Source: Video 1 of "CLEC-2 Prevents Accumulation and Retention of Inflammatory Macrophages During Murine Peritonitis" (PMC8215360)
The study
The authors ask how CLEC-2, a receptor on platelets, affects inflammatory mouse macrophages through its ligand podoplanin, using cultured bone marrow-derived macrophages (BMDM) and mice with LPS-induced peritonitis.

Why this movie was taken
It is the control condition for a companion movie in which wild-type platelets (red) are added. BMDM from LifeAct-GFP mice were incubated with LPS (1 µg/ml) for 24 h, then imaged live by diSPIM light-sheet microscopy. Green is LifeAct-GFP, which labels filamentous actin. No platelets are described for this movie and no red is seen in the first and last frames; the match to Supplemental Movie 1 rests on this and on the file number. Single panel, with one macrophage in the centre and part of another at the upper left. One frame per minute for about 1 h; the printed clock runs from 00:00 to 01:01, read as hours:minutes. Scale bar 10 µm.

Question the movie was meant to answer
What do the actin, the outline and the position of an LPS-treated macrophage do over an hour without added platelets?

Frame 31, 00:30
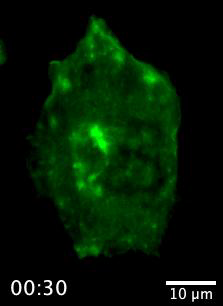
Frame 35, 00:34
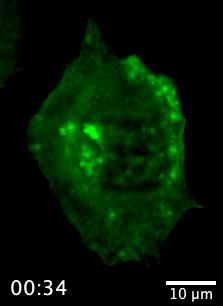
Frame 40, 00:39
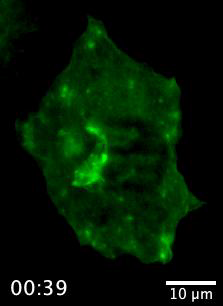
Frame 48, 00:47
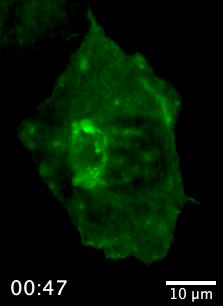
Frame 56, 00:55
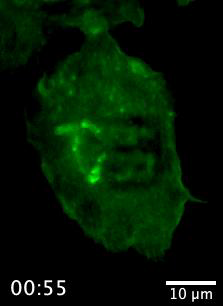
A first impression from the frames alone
A lasting oval boundary is repeatedly re-coated with F-actin for about half an hour. Seen: a thin curved rim is visible beside coarse clumps at 00:29-00:31. Arcs, crescents and nearly closed ovals then recur at the same place until 01:01, with clumps remodelling from minute to minute. The thin rim appears before the fullest ring, so actin may be loading onto an existing surface. Known: one macropinocytic cup usually closes within minutes, and actin can reassemble repeatedly on internal vesicles or around nuclei. Inferred: the surface could be a large vacuole with repeated actin flashes, the nucleus, or a raised dorsal zone that ruffles repeatedly. Repeated flashing on a vacuole of roughly 7 by 12 µm would be the most unusual of these.

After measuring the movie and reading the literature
Actin ruffles keep redrawing one oval
In one inflammatory macrophage that stays put, actin clumps and arcs keep reappearing along the same oval near the cell centre for about half an hour, most likely as surface ruffles on the raised cell body, although the flattened images cannot prove the depth.

What decides between a surface ruffle, a vacuole and the nucleus is depth, and this file has none: the movies are maximum projections, with no nuclear, membrane or fluid dye. The cause is therefore inferred.

What is seen, in one macrophage, is a site that keeps attracting actin. From frame 30 to 62, arcs and clumps return to one oval of about 5-6 by 10-11 um. An ellipse chosen on alternate frames shows a bright rim in 25 of 33 frames not used to choose it, and none of 150 other positions scores higher. But a nearly closed ring is the exception: only 6 of 33 frames have three quarters of the rim, and 21 have half.

The first reader's timing is half right. The outline is clearer from about frame 30 (at least half drawn in 3 of 28 earlier frames against 21 of 33 later ones), yet the site was already active: the later ellipse is positive in 12 of 21 frames from 9 to 29. Clumps and partial arcs come before the thin rim, so actin loading onto a bare pre-existing surface is not shown.

Clumps change shape each minute by eye. My number for this is weak: sector correlation at one minute is 0.16 on the ring but 0.18 in plain cytoplasm, and some spatial pattern persists (0.39). No lifetime or period is claimed.

I favour repeated dorsal ruffling near the edge of the raised cell body, about 65%. The paper's electron micrograph of an LPS-treated macrophage without platelets shows a central crown of tall ruffles, and a dim striped box beside the oval suggests a tall refractile body. Against this, fibroblast dorsal ruffles usually avoid the nucleus, the stripe match is weak, and the box limits are uncertain. Perinuclear actin stays possible, about 18%. A large vacuole is less likely, about 10%; its interior is darker than the cell median in only 6 of 33 frames, though projection blunts that test.

The companion movie could not test this: by eye an actin-edged oval appears in frames 36-52, but my search failed to separate those frames.

The source paper uses the movie only to call the cells sessile. The nearest paper opened shows LPS ruffle patches that migrate over the macrophage surface; recurrent and pinned dorsal ruffles are known in other cells. What is left is one cell whose ruffling kept to one oval for 33 minutes: a new case of a known kind.

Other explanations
Perinuclear or juxtanuclear actin, about 18%. For: size and position suit; a thin actin-edged oval is seen by eye in Video_2; the stable spatial component. Against: coarse, one-sided, changing clumps; calcium-driven perinuclear actin reverses within minutes (abstract). The dim box, not the oval, could be the nucleus. No dye.
Actin repeatedly assembling on one large vacuole, about 10%. For: fixed oval, occasional near-closed thin ring (frames 52, 55). Against: interior seldom dark (10th percentile below the cell median in 6 of 33 frames, 0.78-0.98), though projection makes this weak; no birth by cup closure seen; clumps extend beyond the outline; nearly closed in only 6 of 33 frames.
Artefact making the ring, about 4%: stripes are probably optical, but moving clumps are not explained by it.
Other or mixed, about 3%.

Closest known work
Nearest: PMC8355319 (opened). Same: macrophages, 24 h LPS, light-sheet imaging, recurrent dorsal ruffle patches. Differs: fetal liver macrophages, 100 ng/ml, membrane and PI3K probes, patches migrate. Left as new: only that activity kept to one oval in this one cell.
PMC4289068 (opened): fibroblast dorsal ruffles reappear at one position with a period of about 6 min and usually avoid the nucleus. Here no period is resolved.
PMC5481797 (opened): dorsal ruffles pinned at the cell boundary outlive normal ones; here the site is central.
PMC12702681 (opened): LPS induces macropinocytic cups; no fixed outline in passages read.
PMC5140269, PMC12868199 (abstracts only): perinuclear actin.
Two searches for repeated actin flashes on phagosomes or macropinosomes returned no matching giant vacuole; limited evidence of absence.

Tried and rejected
Thin rim before clumps: not supported. Sharp onset at frame 30: narrowed to a clearer outline at a site already active. Continuous ring: 6 of 33 frames nearly closed. My earlier claim of almost complete renewal each minute: withdrawn, since cytoplasm gives the same value. My earlier span of about 50 min: narrowed to 33 frames, weaker before (12 of 21). Oscillation: no period. Dark lumen: mostly absent but not decisive. Stripes cast directly by ring brightness: weak. Box limits by threshold: unreliable. Oval search in Video_2: failed as a test.

